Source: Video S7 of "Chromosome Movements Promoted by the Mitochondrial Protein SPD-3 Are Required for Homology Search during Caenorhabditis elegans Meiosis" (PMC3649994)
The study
The authors film living C. elegans hermaphrodites to follow SUN-1, an inner nuclear envelope protein that forms aggregates where chromosome ends (pairing centers) attach in early meiosis. They compare wild type, mutants, motor knockdowns and drug treatments.

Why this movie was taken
It is the dhc-1 RNAi (dynein knockdown by feeding) condition; Video S6 is the empty-vector control. Grey signal is SUN-1::GFP, single channel, one panel. The nuclei filmed are in the transition zone of the germ line (leptotene-zygotene). Worms were immobilised with levamisole on an agarose pad. Z-sections through the whole depth of the nuclei were taken every 5 s for about 6 min (71 frames); by the methods, sections are 1 µm apart and shown as maximum projections. No clock is printed. Scale bar is labelled 15, unit not printed, presumably µm.

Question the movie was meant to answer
How do SUN-1::GFP aggregates look and behave over time on the nuclear envelope when dynein is knocked down, compared with control worms?

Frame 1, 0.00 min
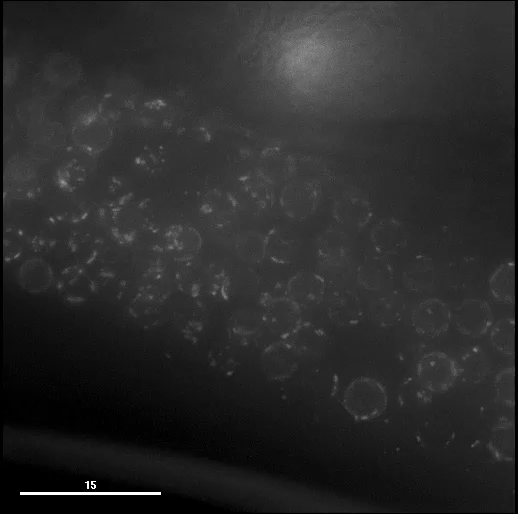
These are meiotic nuclei in a C. elegans gonad, at the stage when each chromosome must find its homolog, and SUN-1::GFP marks their inner nuclear envelope. In other work, each chromosome's pairing center, near one end, binds a zinc-finger protein (HIM-8 or a ZIM) and attaches to the envelope, where SUN-1 gathers beneath its outer-membrane partner ZYG-12. ZYG-12 recruits dynein, so microtubule-based force can cross the envelope and drag chromosome ends along it. In normal transition-zone nuclei the aggregates travel, meet, merge into larger patches and separate again, probably helping ends to test partners. Depleting dynein heavy chain asks how much of that behaviour needs this motor.

SUN-1 has already concentrated at sites on the envelope despite the knockdown: many nuclei carry several bright foci or short curved plaques following the rim, over a fainter ring of unaggregated SUN-1. Aggregate formation therefore does not appear to need full dynein activity, though RNAi may leave some motor behind. Nuclei differ: some have foci spread around the envelope, others have them crowded on one side, and a few show a nearly smooth ring, perhaps at another stage. One time point cannot show whether the aggregates move or whether plaques are fused foci.

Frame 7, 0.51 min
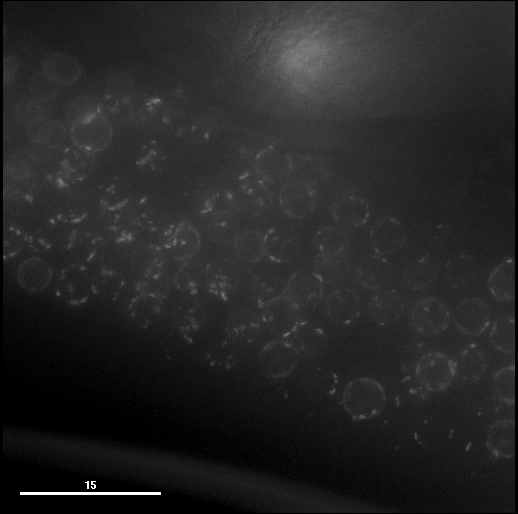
Chromosome attachment sites on some nuclear envelopes are still rearranging after dynein knockdown, while others hardly shift. In one nucleus near the distal-looking, aggregate-rich side of the field, scattered SUN-1 foci gather within about 15-20 s into an elongated patch that then persists; in the nucleus just below it, a curved plaque becomes distinct over the same period. A compact cluster farther along also opens into an arc. These changes suggest that at least some plaques form when neighbouring foci come together, although a rolling nucleus or slight focus change, which brings several rims into clearer view, could mimic this.

Elsewhere, a nucleus with foci crowded on one side keeps them there, and the short rim patches on several sparsely labelled nuclei stay nearly in place. The remaining motion could come from dynein left after RNAi, another force or passive drift along the membrane. It is well below normal: over the first half-minute only about 1% of tracked aggregates end more than 1 µm from where they began, against about 29% in the empty-vector control (Video S6).

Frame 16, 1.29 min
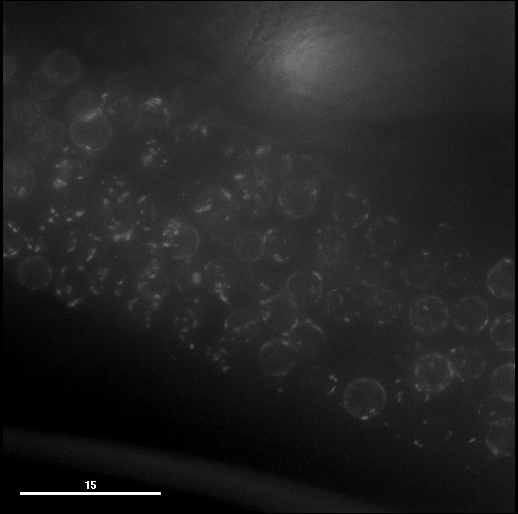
Chromosome attachment sites can still come apart as well as gather after dynein knockdown, so the SUN-1 plaques are not all locked assemblies. In the aggregate-rich region, the curved plaque noted earlier begins to break up within about 10-15 s and is a loose group of separate foci by the end. The elongated patch in the nucleus above it shortens into a compact cluster with small foci around it, so it did not persist as I suggested. Deeper in the tissue, neighbouring foci draw together into one rounded patch, though overlap in projection could look like fusion.

The foci that separate probably mark individual chromosome ends, or small groups of them, that had been side by side. Their shifts are mostly short, and the one-sided cluster farther along and the paired foci at one pole of a large, sparsely labelled nucleus keep their positions. That pattern fits local shuffling better than long travel around the envelope, with residual dynein or passive membrane drift as possible causes.

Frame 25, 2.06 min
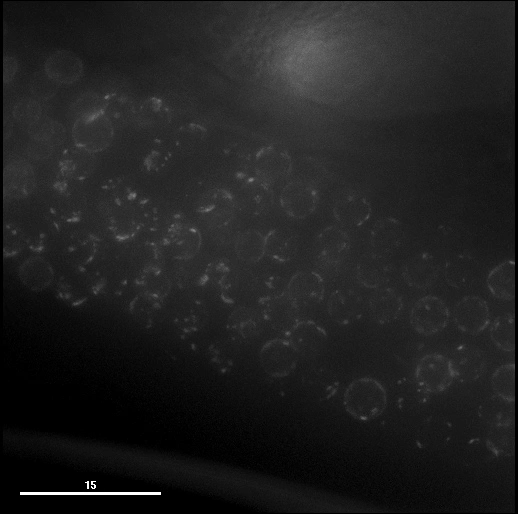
One chromosome attachment site leaves its neighbours and moves about 1.1 µm along its envelope in roughly 30 s, so dynein knockdown has not held every site in place. In the nucleus with the one-sided cluster, a SUN-1 focus becomes distinct at the cluster's edge by about 1.4 min, brightens, reaches the free rim by about 1.9 min and stops there, while its companions stay crowded. My earlier view that this cluster keeps its position now holds only for most of its foci. The trip averages about 35 nm/s, within the background range reported for sodium-azide-killed worms (up to 40 nm/s, PMC2991264), although its steady direction suggests a real pull. Shifts over 1 µm in 30 s are ordinary in the empty-vector control, about one aggregate in four, but rare here. Residual dynein, or a tug transmitted through the chromatin, could have moved this site; rotation of the whole nucleus is less likely because the cluster did not follow.

In the neighbouring nucleus, foci on one side gather into a compact bright patch, while the opposite patch spreads into a crescent. The rounded patch deeper in the tissue elongates and shifts by under 1 µm, so it is still pliable. The long plaque on the distal-looking nucleus and the polar pair barely change, showing how uneven mobility is among nuclei.

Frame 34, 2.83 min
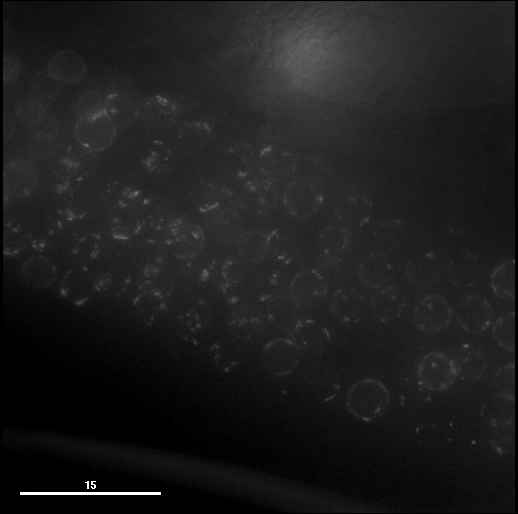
Chromosome attachment sites keep regrouping locally on some envelopes despite dynein knockdown, while others barely change. On one nucleus near the gonad edge, SUN-1 foci first spread out along the rim, then crowd toward one end of that arc by about 2.8 min. On another nucleus, the elongated patch that had already gathered on one side of the envelope by about 0.9 min narrows and lengthens to nearly 2 µm from about 2.4 min without brightening, as if its member sites were lining up side by side. A second patch on the opposite rim of the same nucleus fades meanwhile, so a slight tilt or focus change may contribute. Deeper in the tissue, a curved plaque holds its hook shape until about 2.6 min and has split into separate foci by the end, supporting the idea that some plaques are chromosome ends lying side by side.

The focus that left the one-sided cluster stays apart and shifts by less than about 1 µm, part of it whole-tissue drift. Its earlier trip therefore looks brief rather than sustained, as occasional pulls by leftover dynein might produce. The distal-looking plaque and the polar pair stay in place, so stable attachment sites coexist with pliable ones.

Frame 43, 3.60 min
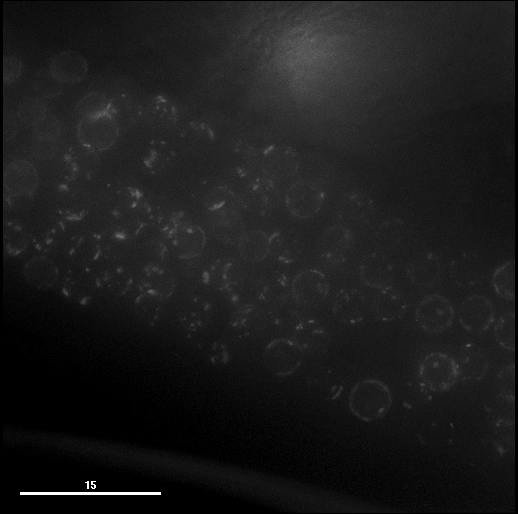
Chromosome attachment sites can still make a fast run after dynein knockdown, although most of the remodelling remains local. On a nucleus near the gonad edge, a loose SUN-1 cluster stretches and splits at about 3.0-3.2 min: one group of foci slides about 1.4 µm away from the rest in roughly 15 s, then stops as a separate patch, leaving an arc of weaker foci behind. That is about 95 nm/s, inside the 40-160 nm/s range reported for most wild-type aggregates (PMC2991264). It is the clearest sign so far that some motor force, perhaps from residual dynein, still reaches these envelopes, although projection cannot exclude a site on an overlapping nucleus.

In an aggregate-rich nucleus in the middle of the tissue, scattered foci line up by about 3.1 min, then draw into a compact patch by 3.3 min that is still clustered at 3.6 min. The elongated plaque just below shortens into a rounder patch, probably as its component sites crowd together, although a tilt of the envelope could foreshorten it. The persistent elongated patch on a nearby nucleus shifts by only about half a micrometre beyond tissue drift, and the distal-looking plaque and polar pair remain in place. Rare runs over a background of short-range shuffling describe this interval best.

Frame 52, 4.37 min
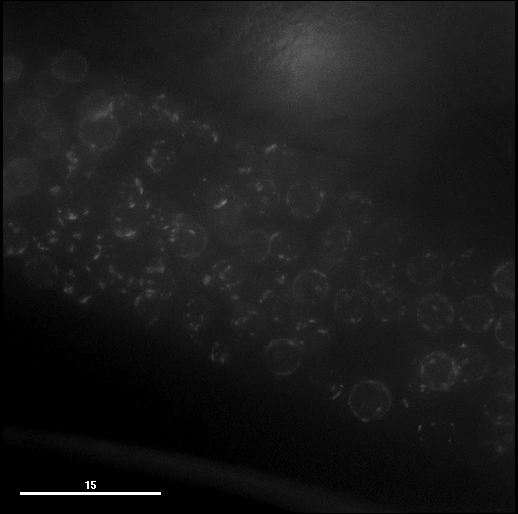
Chromosome attachment sites that had crowded together are loosening again, so the gatherings seen earlier were temporary contacts rather than permanent fusions. In the aggregate-rich nucleus in the middle of the tissue, the compact SUN-1 patch opens by about 3.9 min, regroups as two or three close foci, then in the last 5 s becomes a narrow streak about 2 µm long, with smaller foci left nearby. Just below it, the patch that had shortened lengthens again by about 3.8-3.9 min and becomes a curved plaque. Its quick return to the earlier shape fits sites sliding apart along the membrane, though a nuclear tilt could contribute to both changes. A cluster near the gonad edge also spreads into a line of foci.

These shifts are mostly about 1 µm or less and have no common direction, which fits local shuffling by residual dynein or passive forces. The persistent elongated patch, the distal-looking plaque and the polar pair again hardly move, so the difference between pliable and stable sites has lasted over four minutes.

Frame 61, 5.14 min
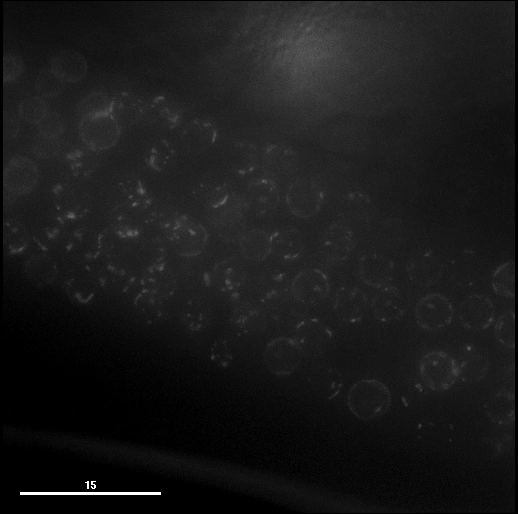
Chromosome attachment sites keep changing partners over short distances, closing up in some places while loosening in others, more than five minutes into the dynein-knockdown recording. In the aggregate-rich nucleus in the middle of the tissue, the narrow SUN-1 streak keeps its length of about 2 µm until about 4.5 min, then contracts to a patch about 1 µm long, with the smaller foci still beside it. Its total signal hardly changes, so the same sites have probably crowded closer, although a tilt could foreshorten it. Just below it, the smooth curved plaque turns lumpy and then resolves into a row of closely spaced foci, hardly shifting as a whole. This again suggests that such plaques are several chromosome ends lying close together, although a small focus change could sharpen their separation.

Near the gonad edge, two separate aggregates meet: a patch slides somewhat less than 1 µm along the envelope over about 20 s and joins a short streak, giving a V-shaped plaque at 5.14 min. The persistent elongated patch flattens, then curves into a longer arc without breaking up, and the distal-looking plaque stays put. Short-range remodelling, from residual dynein or passive forces, still fits best.

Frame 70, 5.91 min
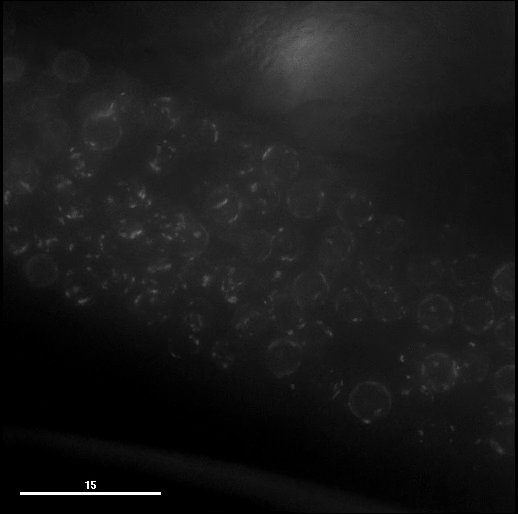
Chromosome attachment sites keep their patchy distribution to the end of the dynein-knockdown recording, with only modest rearrangement. From about 5.5 min several separate nuclei gain rims and SUN-1 plaques together, which points to tissue moving in depth rather than sudden aggregate assembly. One such nucleus near the gonad edge brings its rim bar back into view; the bar lengthens slightly along the rim, then holds its place for about 25 s.

The nucleus with the persistent elongated patch now shows a fuller outline. The patch lies inside it, so it probably sits on an upper or lower face of the envelope, with a second plaque on the rim about 2 µm away. Two separate plaques on one envelope suggest that the chromosome ends need not collect at a single site. In a neighbour, a crescent becomes a compact patch about 1.4 µm away within about 30 s, though the depth shift could contribute.

The distal-looking plaque stays put, about 0.6 µm from where it began once tissue drift is removed. Clustering, local loosening and rare longer moves still coexist, and the mobility is far below normal: in this last stretch about 3-4% of tracked aggregates shift by more than 1 µm in 30 s, against about 17% in the empty-vector control.

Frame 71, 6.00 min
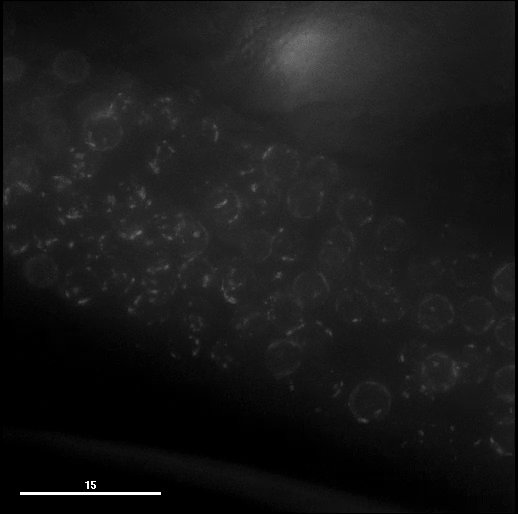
The chromosome attachment sites barely move in these last 5 s, and most of what changes is probably tissue shifting in depth. Several faint envelopes fill in together, including one near the gonad edge that was almost invisible, and SUN-1 is unlikely to spread around several nuclei at once this quickly. Beside a nucleus lower in the tissue, two neighbouring foci now read as one slanted bar, but the same shift could have brought the stretch between them into view.

The persistent elongated patch and its companion on the rim keep their spacing, and the distal-looking plaque stays put even as rims around it change. These sites therefore hold their places on the envelope from one time point to the next. That agrees with the slow, local remodelling seen throughout, probably driven by residual dynein or passive forces. In the empty-vector control, aggregates move more than twice as fast from frame to frame and lose their arrangement within about a minute, so dynein normally supplies most of the travel, though not the attachment itself.

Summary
In early meiosis, each chromosome's pairing center attaches to the nuclear envelope, where SUN-1 gathers beneath ZYG-12. Other work shows that ZYG-12 recruits dynein, which drags these ends along the envelope so that they meet, merge and separate, probably helping homologs test one another. Here, with dynein heavy chain targeted by RNAi, SUN-1 foci and plaques were already present at 0 min. From about 0.5 min some foci gathered into patches, and by 1.3 min one plaque had loosened into separate foci. Around 1.4-1.9 min one focus moved about 1.1 µm away from its cluster, and near 3.1 min a group of foci ran about 1.4 µm in roughly 15 s. In the mid-tissue nucleus, patches compacted near 3.3-3.6 min and drew out by 4.4 min; by 5.1 min one had contracted again while the one below it had resolved into a row of foci. Most shifts were well under 1 µm, and some sites held position throughout. Residual dynein, other forces or passive drift could drive this motion. After 5.5 min several rims appeared together, probably because the tissue shifted in depth.

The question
With dynein knocked down, SUN-1 still forms foci and curved plaques, often several per nucleus, spread around the envelope or crowded on one side, but they travel much less than in control worms. Tracked in the same way after removing drift, aggregates here have a median frame-to-frame speed of about 17 nm/s, against about 44 nm/s in the empty-vector control (Video S6) and 41 nm/s in untreated wild type (Video S3). Only 2-4% end more than 1 µm away after 30 s, against 20-26% in the empty-vector control. More than 80% of steps here fall below 40 nm/s, the background range reported for azide-killed worms (PMC2991264). Dynein is therefore needed for most of the travel, but full dynein activity is not needed to form aggregates or keep them at the envelope; earlier dynein depletions likewise left chromosome ends attached but static (PMC6823321). Fusion and splitting have not stopped, only become local. Aggregates look smaller and dimmer than in Video S6, but their areas overlap those in Video S3, and brightness is not calibrated between movies. The movies show one worm per condition, knockdown strength is unknown, tracking was on projections, and depth shifts can mimic fusion or splitting.

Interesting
1. A run near 3.1 min reached about 95 nm/s, a normal wild-type speed (40-160 nm/s in PMC2991264), in a worm where most sites barely move. Knockdown may make runs rarer rather than slower, as expected if few sites still engage a motor. Confidence is moderate, because this is one clear run seen in projection. Faster three-dimensional imaging with tagged DHC-1, and counts of run frequency and speed, would test it.

2. The stable distal-looking plaque lies where two envelopes seem to touch and moves only about 0.6 µm in six minutes. Contact might hold sites in place, or two overlapping rims may simply add their signal. Confidence is low. Finer z-sections and a membrane marker would separate these, and comparing plaque mobility at contacts and free rims would test anchoring.

3. Pliable and stable sites coexist for six minutes, and an almost smooth SUN-1 ring persists at the gonad edge beside aggregate-rich nuclei. Similar smooth rings occur in Videos S3 and S6, so that ring is probably a matter of stage or cell type rather than knockdown. Nuclei with pliable or stable sites may differ in remaining dynein, in stage, or in whether ends are already synapsed. I am moderately sure of the difference. Tracking sites with ZIM/HIM-8 and SYP markers, alongside tagged DHC-1 and after microtubule disruption, would help separate these causes.

